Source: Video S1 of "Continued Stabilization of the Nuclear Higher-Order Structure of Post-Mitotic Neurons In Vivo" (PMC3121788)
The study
The authors compare how nuclear DNA is organised in cerebral cortex neurons of rats of four ages (newborn, 7, 80 and 540 days), and in hepatocytes. They use nucleoids: isolated nuclei or cells lysed in high salt and non-ionic detergent, which removes histones and leaves naked, supercoiled DNA loops attached to a protein framework, the nuclear matrix.

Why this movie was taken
It is the newborn (P0) neuron case in a set filmed the same way across ages and the two cell types. One nucleoid from male Wistar rat cortex is on a slide with 80 µg/ml ethidium bromide, a dye that fluoresces on DNA (shown in red to yellow) and also intercalates, altering loop supercoiling and putting mechanical stress on the loops, their attachments and the matrix. The matrix has no separate label. Epifluorescence, single panel, 30 frames over about 30 s in real time. No scale bar or clock in the frames.

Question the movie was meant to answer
How do the DNA and the nuclear matrix of a newborn neuron nucleoid respond to a high ethidium bromide concentration over 30 s?

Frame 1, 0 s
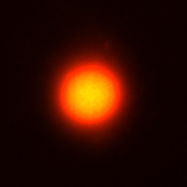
This is the stripped nucleus of a newborn cortical neuron, in which naked DNA loops stay anchored at their bases to a protein nuclear matrix. In the living cell, histones wrap this DNA. When salt and detergent remove them, the wrapping is left behind as negative supercoils, which persist because the anchors stop each loop from rotating freely. Ethidium slides between base pairs and unwinds the helix. Other work gives two pictures of a high dose. In human nucleoids, rising ethidium first relaxes the loops and then winds them up again, so they shrink (PMC1977490). In rat hepatocyte nucleoids, ethidium is described as a lever that unwinds the loops into a halo around the matrix, and the rotating, expanding DNA pulls hard enough on its anchors to break a newborn matrix (PMC2806039). The experiment asks whether a newborn neuron's matrix can bear that load.

At this moment the nucleoid is intact. Ethidium-bound DNA fills one nearly round body, densest or thickest at its centre, with a smooth margin and no DNA spilling out. Its signal falls away gradually into a faint surround, which is probably the fringe of extended loops, although out-of-focus light from a bright sphere would add to it. The unlabelled matrix can only be inferred, probably within the dense body. How long the dye acted before filming is unknown, so the state of the supercoils cannot be read from this shape.

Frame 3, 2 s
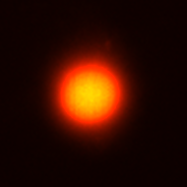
The nucleoid is holding together under the ethidium load, but its outer DNA is already starting to spread. Over these two seconds the margin moves out by about 1% and the glow just outside it gains about 5% in signal, while the centre dims by less than 1%. The fringe gains while the centre does not, as expected if peripheral loops are unwinding outward. Bleaching cannot brighten a fringe, though a small focus change could mimic so slight a shift. No breach, bulge or escaping strand appears, so the matrix and anchors are probably still containing the stress, although the unlabelled matrix could be weakening without yet changing the DNA's shape.

A faint speck just outside the body moves slightly outward, by about 2% of its distance from the centre. It may be a bit of DNA still tethered to the nucleoid, or unrelated material near it.

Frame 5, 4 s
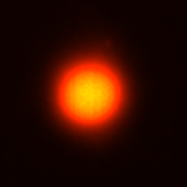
The nucleoid remains whole while its outer DNA spreads faster. Over these two seconds the margin moves out by about 2%, most clearly on the side facing the speck, and the glow outside it gains about a tenth in signal. The centre fades by less than 1%. The same direction of change as at 2 s, now larger, makes random flicker unlikely.

The likely cause is that ethidium is still unwinding peripheral loops, which extend as they lose supercoils. Loops could also gain freedom because anchors, or the matrix beneath them, yield to the torsional load. Bleaching would dim the fringe rather than brighten it, and simple blurring of the body would not carry its whole margin outward like this, but a change of focus is not fully excluded. The boundary has not ruptured and no strand or jet of DNA escapes, so most of the DNA is still held.

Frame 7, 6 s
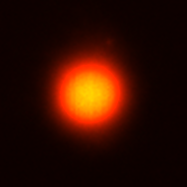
The nucleoid holds most of its DNA in one compact body, and its outer loops continue to spread, now on all sides. Over these two seconds the margin moves out by another 1 to 2% and the glow gains signal all around, reaching about a fifth more than at the start. The central dense region keeps its width while dimming slightly. A steady centre inside an expanding fringe is what unwinding peripheral loops around a stable matrix would give.

The speck has edged further out, to about 6% beyond its starting distance, while the body's centre has shifted far less. If it is tethered DNA, spreading loops could be carrying it outward, though loose material could drift as far. It stays as sharp as before, which gives no support to a focus change at its depth. With no breach or sudden expansion, the matrix and most loop anchors have probably not given way under the torsional load.

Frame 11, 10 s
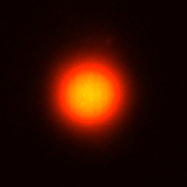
The nucleoid keeps most of its DNA tightly held, and the spreading of its outer loops is now slowing. Over these four seconds the margin advances by less than 1%, while the glow gains about as much signal as it did in the previous two seconds, and does so on all sides. The centre fades by another 1%. The body has widened by about 5% at its margin since filming began, without a breach or jet. Expansion that slows in this way would fit loops approaching their unwound length, with their bases still anchored.

Yielding anchors are not needed to explain this. In other work, light that excites ethidium in DNA halos also breaks DNA strands (PMC5526987), and a nicked loop can unwind while its base stays attached. A contribution from focus remains possible.

The speck has edged further outward, to about 8% beyond its starting distance, while the body barely shifts, so the whole slide is not moving. Spreading loops could be carrying it, but no strand visibly links it to the nucleoid.

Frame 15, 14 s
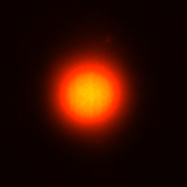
The nucleoid's outer loops have stopped spreading. Over these four seconds the surrounding glow keeps both its reach and its signal, about a quarter stronger than at the start, while the centre and the margin of the dense body fade by about 1 to 2%. The halo has therefore reached a plateau, probably because the loops free to unwind have extended as far as their length and anchors allow. The continued dimming no longer comes with any outward gain, so bleaching can account for most of it.

The expansion ended gently, without a step or a breach, so there is no sign of a threshold at which the matrix gives way. The boundary stays smooth and nearly round, suggesting that the framework still bears the load on all sides. The speck creeps out a little further even though the glow has stopped, which slightly weakens the idea that spreading loops carry it. It still shows no visible strand to the nucleoid.

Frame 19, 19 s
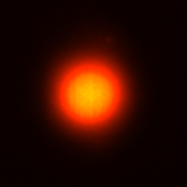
The nucleoid keeps its halo at a constant reach while the margin of its dense body begins to draw in, slowly and almost evenly around the circumference. Over these five seconds the margin retreats by less than 1% and loses about 2% of its signal, and the centre and the glow each fade by less than 1%. The margin dims slightly more than the regions on either side of it, so uniform bleaching is not the whole explanation. DNA at the margin could be settling back toward the matrix, could be bleaching faster, or could be slightly out of its earlier focus.

No DNA visibly leaves the dense body for the halo in this interval. The speck nearly stops and is no wider than before, so it gives no sign of spreading DNA or of a focus change at its depth. The body still keeps its round shape, central peak and position, and no strand or jet escapes, so most anchors and the underlying framework have probably survived the torsional load so far.

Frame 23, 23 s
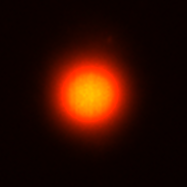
The nucleoid is still holding together, and over these four seconds it changes very little. Its dense DNA keeps the same round outline, position and central peak. The halo keeps its reach, the centre dims by less than 1%, and the margin draws in by about half a percent, continuing the slow retreat seen at 19 s. If anchors were failing in a cascade, each loss shifting load onto its neighbours, the halo should be widening faster and unevenly. Instead, most attachments and the unlabelled matrix are probably still bearing the torsional stress after more than 20 s of filming.

The speck has barely moved and is as sharp as before. It has stopped within a few seconds of the halo, which would suit a tether at its limit, but loose debris that has settled would look the same.

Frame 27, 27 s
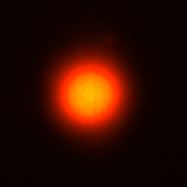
The nucleoid is still intact and has barely changed over these four seconds. Its DNA keeps the same round outline, position and central peak, and its halo keeps the same reach. Only a very slow dimming of the body and a retreat of its margin by less than half a percent continue.

This plateau, which has lasted since about 10 s, would fit a limited set of peripheral loops that has already unwound to its full extent while the rest stays packed and anchored. It also argues against steady nicking as the main driver, because light-made breaks should have kept accumulating and freeing loops. This newborn matrix has probably held against the torsional load for 27 s of filming without gross failure. That does not show it is undamaged, because broken attachments inside the packed mass could go unseen while the DNA's outline stays round.

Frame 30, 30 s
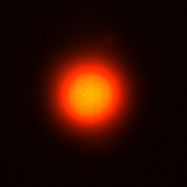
The nucleoid ends the film with most of its DNA still packed in one round body, and nothing new happens in these last three seconds. The halo keeps its reach, the speck keeps its place, and the whole nucleoid dims by about 1%.

Over 30 s, then, this newborn neuron nucleoid shows no rupture, jet or collapse. Its outer DNA spread outward by about 5 to 7% within the first 10 s, its halo then held steady, and its margin drew in slightly as the centre faded by about 7% in all. Ethidium probably finished unwinding the loops that were free to extend, while the matrix kept enough cohesion to hold them. The matrix is unlabelled, so it may have weakened unseen, and focus could contribute to the early spread. A newborn hepatocyte nucleoid filmed the same way looks quite different: its body swells and dissolves into a diffuse cloud within about 15 s. The newborn neuron's structure withstands the same dose, at least in this one nucleoid.

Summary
In this stripped nucleus of a newborn cortical neuron, naked DNA loops are anchored to an unlabelled protein matrix, so twist cannot escape freely. Ethidium unwinds the helix. In some human nucleoids high doses rewind and shrink the loops (PMC1977490), but in rat hepatocyte nucleoids ethidium is described as unwinding loops into a halo around the matrix, with forces that can tear a newborn matrix (PMC2806039).

At 0 s the DNA forms one compact, nearly round body with a faint fringe. From 0 to about 10 s the margin and fringe spread outward by 5 to 7% and the fringe gains about a quarter in signal, while the central dense region keeps its width. This is probably the last part of loop unwinding. From about 10 s the halo stays level, the centre goes on fading steadily, and the margin draws in by about 2%. The body stays round throughout, without rupture, jet or collapse, so the matrix probably kept enough cohesion to hold most loops.

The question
The movie answers this largely, for one nucleoid. The DNA makes a small, even halo within about 10 s and stays in one unbroken body to 30 s. The spread is real in the signal: bleaching cannot brighten a fringe, and simple blurring reproduces it poorly, though focus is not fully excluded. The companion movies give the scale. A newborn hepatocyte nucleoid swells and dissolves into a diffuse cloud, a 7-day hepatocyte nucleoid keeps only a shrunken core with separate fragments inside a widening halo, and an 80-day hepatocyte nucleoid grows a wide halo around a persistent core. Neuron nucleoids of 7 and 80 days keep small halos that do not grow appreciably during filming. The newborn neuron thus resembles the older neurons far more than the newborn hepatocyte. Supercoiling is not measured, the first response to dye was probably missed, the matrix is unlabelled, and one nucleoid per case cannot establish an age effect.

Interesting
1. The fringe gains while the centre fades, but only until about 10 s, and light kept falling on the DNA after that. A limited set of loops reaching full length fits better than steady light-induced nicking, although such breaks are known in ethidium halos (PMC5526987). Confidence is moderate. Repeating the film at several light doses and with radical scavengers would separate the two.

2. After 10 s the margin of the dense body loses about 9% of its signal, against about 4% for both the centre and the halo. Marginal DNA may settle back toward the matrix, or bleach faster, or leave focus. Confidence is low. Focal stacks with a matrix label such as lamin would test this.

3. The glow reaches nearly a fifth further on the side facing the speck than at right angles to that axis, and slightly further on the opposite side, already at 0 s. Loops may be longer or more weakly held there, or the nucleoid may be tilted. Confidence is low to moderate.

4. The speck moves almost straight outward by about 11% of its distance, mostly by 14 s, then stops, without blurring. It could be tethered DNA reaching its limit or loose debris. Confidence is low. Gentle flow and brief DNase treatment would reveal a tether.

